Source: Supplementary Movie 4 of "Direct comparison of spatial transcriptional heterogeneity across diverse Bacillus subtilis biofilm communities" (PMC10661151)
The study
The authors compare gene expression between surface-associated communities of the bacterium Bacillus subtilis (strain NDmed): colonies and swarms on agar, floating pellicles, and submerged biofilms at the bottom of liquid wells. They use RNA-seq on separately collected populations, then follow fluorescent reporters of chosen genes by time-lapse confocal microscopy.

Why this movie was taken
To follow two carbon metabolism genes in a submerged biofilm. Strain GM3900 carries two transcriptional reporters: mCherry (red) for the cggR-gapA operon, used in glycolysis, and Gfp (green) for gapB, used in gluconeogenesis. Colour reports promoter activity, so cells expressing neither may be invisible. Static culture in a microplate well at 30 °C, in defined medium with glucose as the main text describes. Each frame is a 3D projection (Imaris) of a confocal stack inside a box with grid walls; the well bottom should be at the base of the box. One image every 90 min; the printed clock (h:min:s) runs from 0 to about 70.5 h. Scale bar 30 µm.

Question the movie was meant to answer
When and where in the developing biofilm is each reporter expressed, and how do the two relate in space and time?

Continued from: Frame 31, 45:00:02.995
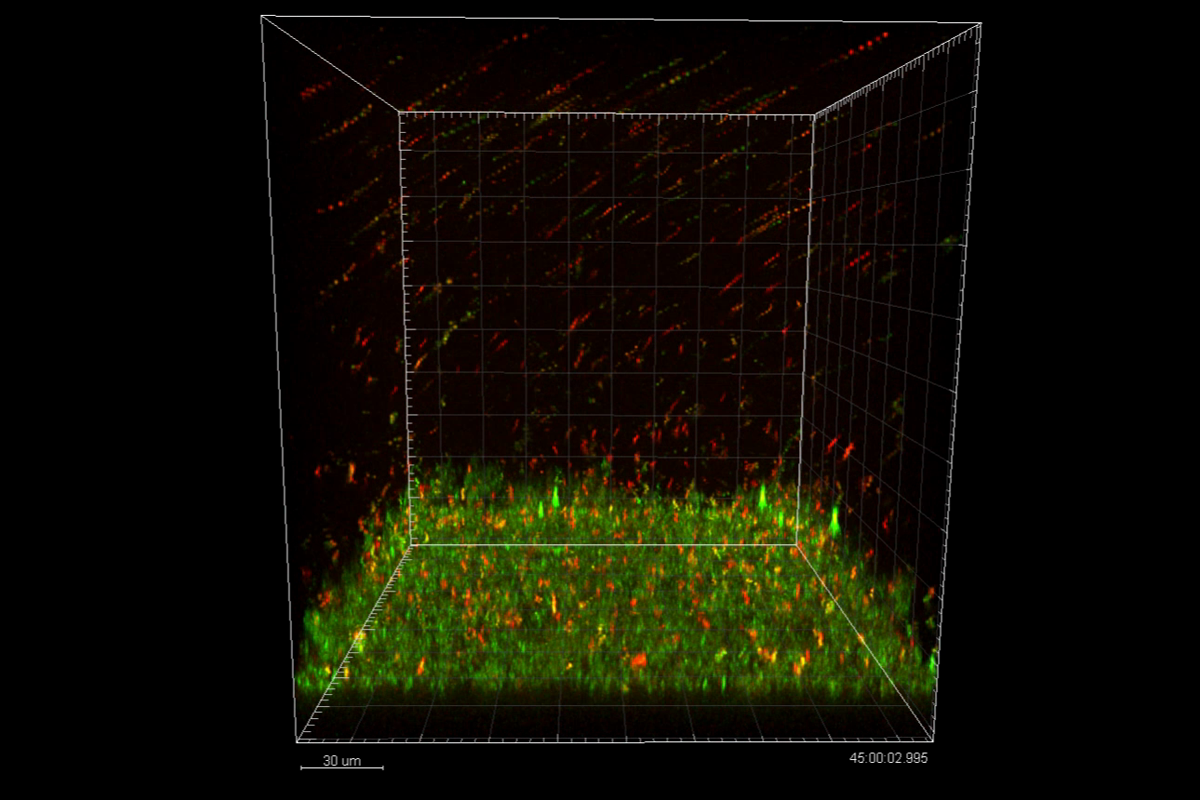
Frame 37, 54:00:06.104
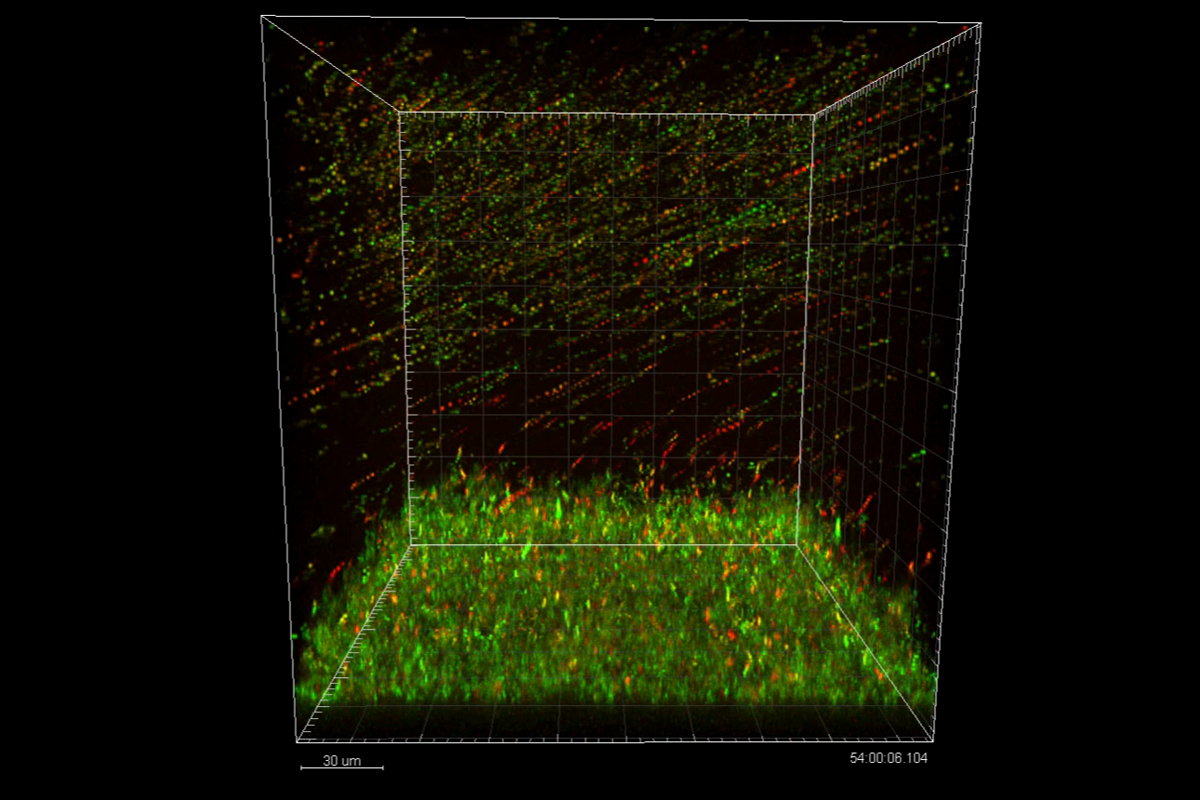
The biofilm is settling into a mainly gluconeogenic state while a mixed population fills the liquid above. Gfp rises further until about 48–49.5 h, then levels off across a layer of nearly constant thickness, so residents probably balance slow growth with loss. mCherry-bright cells inside the biofilm increase a little more to 46.5 h, then fall by about half by 54 h, consistent with a brief return of glycolytic expression or new arrivals, followed by fading. They also gather just above its surface until about 51 h, forming an mCherry-rich fringe over the Gfp-positive layer, then thin out; they may have been loosely attached cells that left or arrivals that never integrated.

Suspended cells are layered for a time: from 48 to 49.5 h most in the lower and middle liquid are mCherry-dominant, while mixed cells increase near the top and crowd the upper liquid by 52.5–54 h, with a sparser zone remaining above the biofilm. That order favours supply from above, perhaps from a pellicle outside the imaged volume, over dispersal from the biofilm. Repeated capture of drifting cells may inflate their number. Their mixed signal resembles that of the suspended cells at 40.5 h and could reflect gapB derepression over retained mCherry, so the gluconeogenic shift probably extends beyond the biofilm, less completely.

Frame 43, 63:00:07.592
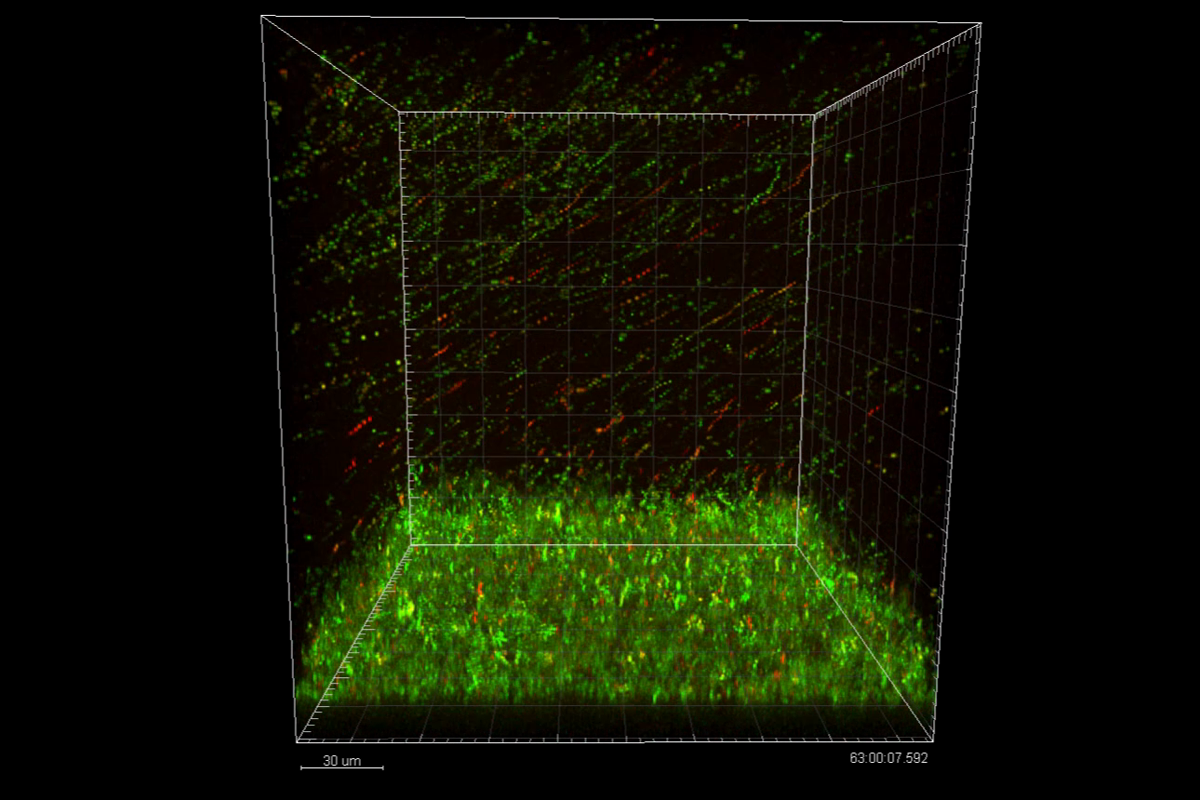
The biofilm keeps its gluconeogenic state and, after a pause, strengthens it, while the suspended population follows. The resident layer keeps nearly the same thickness. Gfp sags slightly to about 57–58.5 h and then climbs past its 54 h level by 63 h, and patches of small Gfp-bright cells become clear from 57–58.5 h, so the earlier levelling-off was not final. These patches could be local microcolonies or settled cells. mCherry-bright cells persist among residents but are about half as numerous by 63 h, as expected if CggR keeps cggR-gapA low in most cells and old mCherry is slowly lost.

Suspended cells shift from mixed signal toward Gfp, most clearly by 61.5–63 h, consistent with continued gapB derepression as inherited mCherry declines, or with replacement by Gfp-positive arrivals. At 57 h the suspended cells drop to about a third and the remaining streaks change slant, then cells return by 58.5 h. Such rapid reversal favours altered currents over death and regrowth. mCherry-bright cells just above the biofilm stay upright then, suggesting loose attachment, but thin out later.

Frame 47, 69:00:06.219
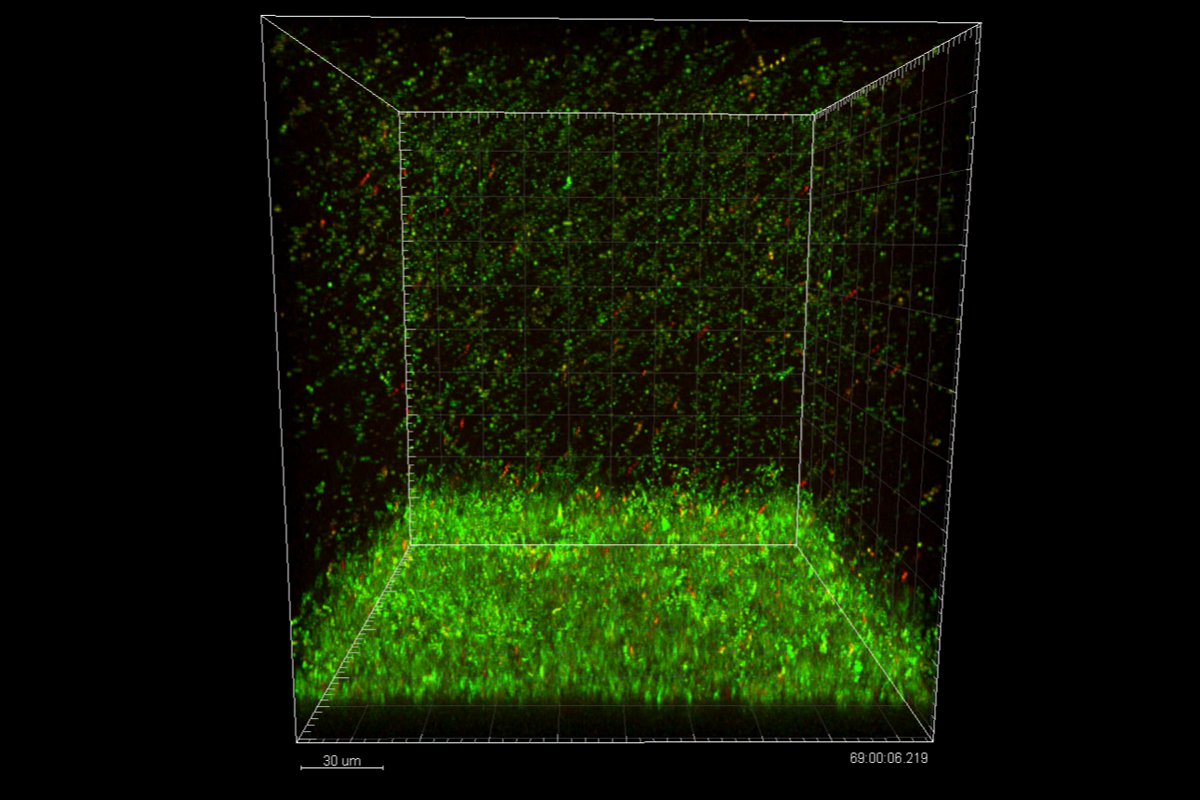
The biofilm is consolidating its gluconeogenic state, with glycolysis reporting now confined to a shrinking minority. Gfp rises steadily among residents, and the bright patches spread and are conspicuous at 66–67.5 h; by 69 h they stand out slightly less as the layer around them brightens, with its thickness unchanged. Most residents therefore probably keep gapB derepressed while growing little, although stable Gfp would accumulate even at steady promoter activity. mCherry-bright cells remain scattered in and just above the biofilm through 67.5 h, then become fewer and smaller at 69 h. They may be losing old mCherry, or leaving.

Suspended cells also become mostly Gfp-positive and, from 64.5 h, more numerous, extending down toward the biofilm by 67.5–69 h. Both compartments thus converge on the same carbon state, with the liquid reaching Gfp dominance later. Parallel streaks give way to scattered dots, so the shared current has probably weakened or cells move more erratically, perhaps swimming again; cell counts across this change are unreliable. A Gfp-bright object at the back holds its place throughout without spreading, as expected for an attached, scarcely dividing cell or clump.

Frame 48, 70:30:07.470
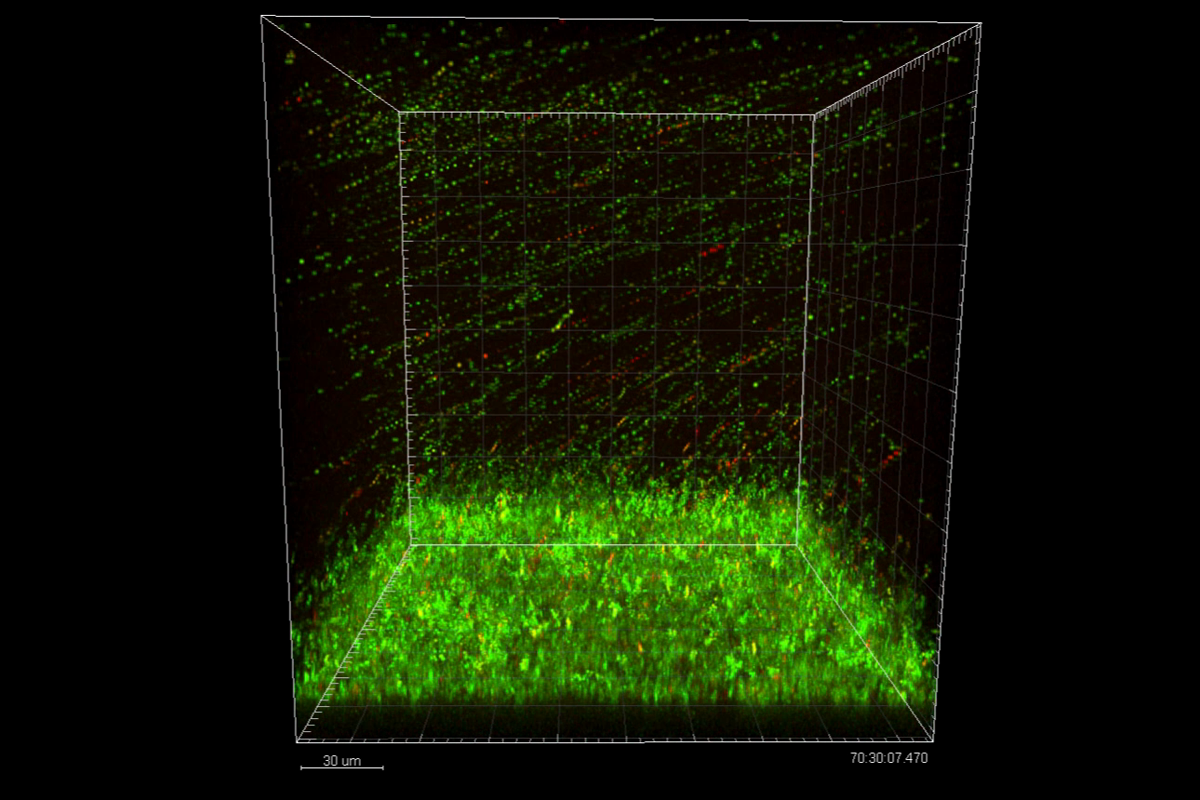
The biofilm ends the recording mainly gluconeogenic, with a glycolysis-reporting minority still present. Gfp remains strong, and rises a little further, across a resident layer of nearly unchanged thickness, as expected if CcpN repression of gapB stays relieved. Bright Gfp clumps still stand out from their surroundings, so residents have not become uniform. Several residents in and between the clumps carry both reporters, while mCherry-dominant cells remain scattered. The mixed cells could be retaining old mCherry while making Gfp, or still expressing cggR-gapA weakly; stable proteins cannot separate these.

Suspended cells are still mostly Gfp-positive, but they again form parallel dotted rows, probably the same drifting cells caught in successive slices. This weakens my suggestion of renewed swimming and makes their true density uncertain.

Over the whole movie, the two reporters mostly succeed each other in time: cggR-gapA dominates early growth, and gapB takes over from about 42–45 h across the biofilm. Cell-to-cell variation outweighs spatial zoning, apart from a temporary mCherry-rich fringe just above the Gfp-positive layer at about 45–51 h.

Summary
*B. subtilis* burns glucose through GapA and, when glucose runs low, reverses the flow through GapB; CggR, which fructose-1,6-bisphosphate relieves (PMC11229326), and CcpN normally keep the two genes opposed. Founder cells at 0 h mostly report cggR-gapA, some with Gfp probably inherited from the inoculum. mCherry-positive cells multiply in the liquid and carpet the base by 7.5–9 h. From about 15 h this population thins, is sparsest on the base near 21 h, and rebuilds an attached carpet by 27 h. Bright mCherry cells halve at 30 h, and cells carrying both reporters become common from 31.5 h. Between 42 and 45 h Gfp rises several-fold across the whole resident layer while its dim mCherry stays nearly level; after a pause around 50–58 h Gfp climbs again to 70.5 h with little change in thickness, as expected for slow-growing cells with gapB derepressed. Suspended cells become mixed by 40.5 h, are mostly mCherry-positive again through about 49.5 h, mixed at 52.5–54 h and mostly Gfp-positive by 61.5–63 h. Glucose exhaustion is the likely trigger, but neither glucose nor oxygen was measured.

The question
The movie answers the timing clearly and the spatial relation partly. cggR-gapA dominates to about 28.5 h (16.5 h frame), both reporters mix around 31.5–40.5 h (36 h frame), and gapB dominates the biofilm from 42–45 h (54 and 70.5 h frames). Residents shift across the whole base without a visible front. Afterwards a shrinking mCherry-positive minority lies among Gfp-positive neighbours, and a temporary mCherry-rich fringe sits just above them at about 45–51 h. The reporters are therefore successive and locally intermingled, but not strictly exclusive: mixed cells are common and residents keep dim mCherry, which may be old protein. Crowded projections could hide fine layering or merge neighbouring cells, stable proteins blur when each promoter stops, and cells expressing neither reporter are invisible.

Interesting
First, the mCherry-positive population falls at 15–21 h and recovers by 27 h without a general rise in Gfp. In a companion movie with Gfp in all cells and propidium iodide, dye-stained, probably dead cells fill the liquid from about 11 h, densest near 15–18 h, while the attached layer stays continuous. Dead cells are also frequent in the water column when another strain forms pellicles (PMC9005697). Lysis of suspended cells and fading reporter in persisting residents are therefore plausible; poor mCherry maturation at low oxygen or departure remain possible. I am confident of the dip, less of its cause, since the wells and clocks differ. A constitutive marker, a dead-cell stain and an oxygen sensor in this strain would decide.

Second, rare Gfp-bright cells appear long before the switch, and some hold position for hours without spreading. They may be non-dividing cells that derepressed gapB early or retained old Gfp; confidence is moderate that they are attached, low on mechanism. Single-cell tracking with a destabilised Gfp and a sporulation or viability marker would test this.

Third, mCherry-bright cells roughly triple in the biofilm between 42 and 45 h and peak at 46.5 h, just as Gfp spreads, and the suspended cells turn mCherry-rich again. They could be a glycolytic subpopulation using residual or released sugar, or arrivals from elsewhere in the well. Confidence is low to moderate. Photoconvertible tagging of residents, a destabilised mCherry and a glucose pulse would help.

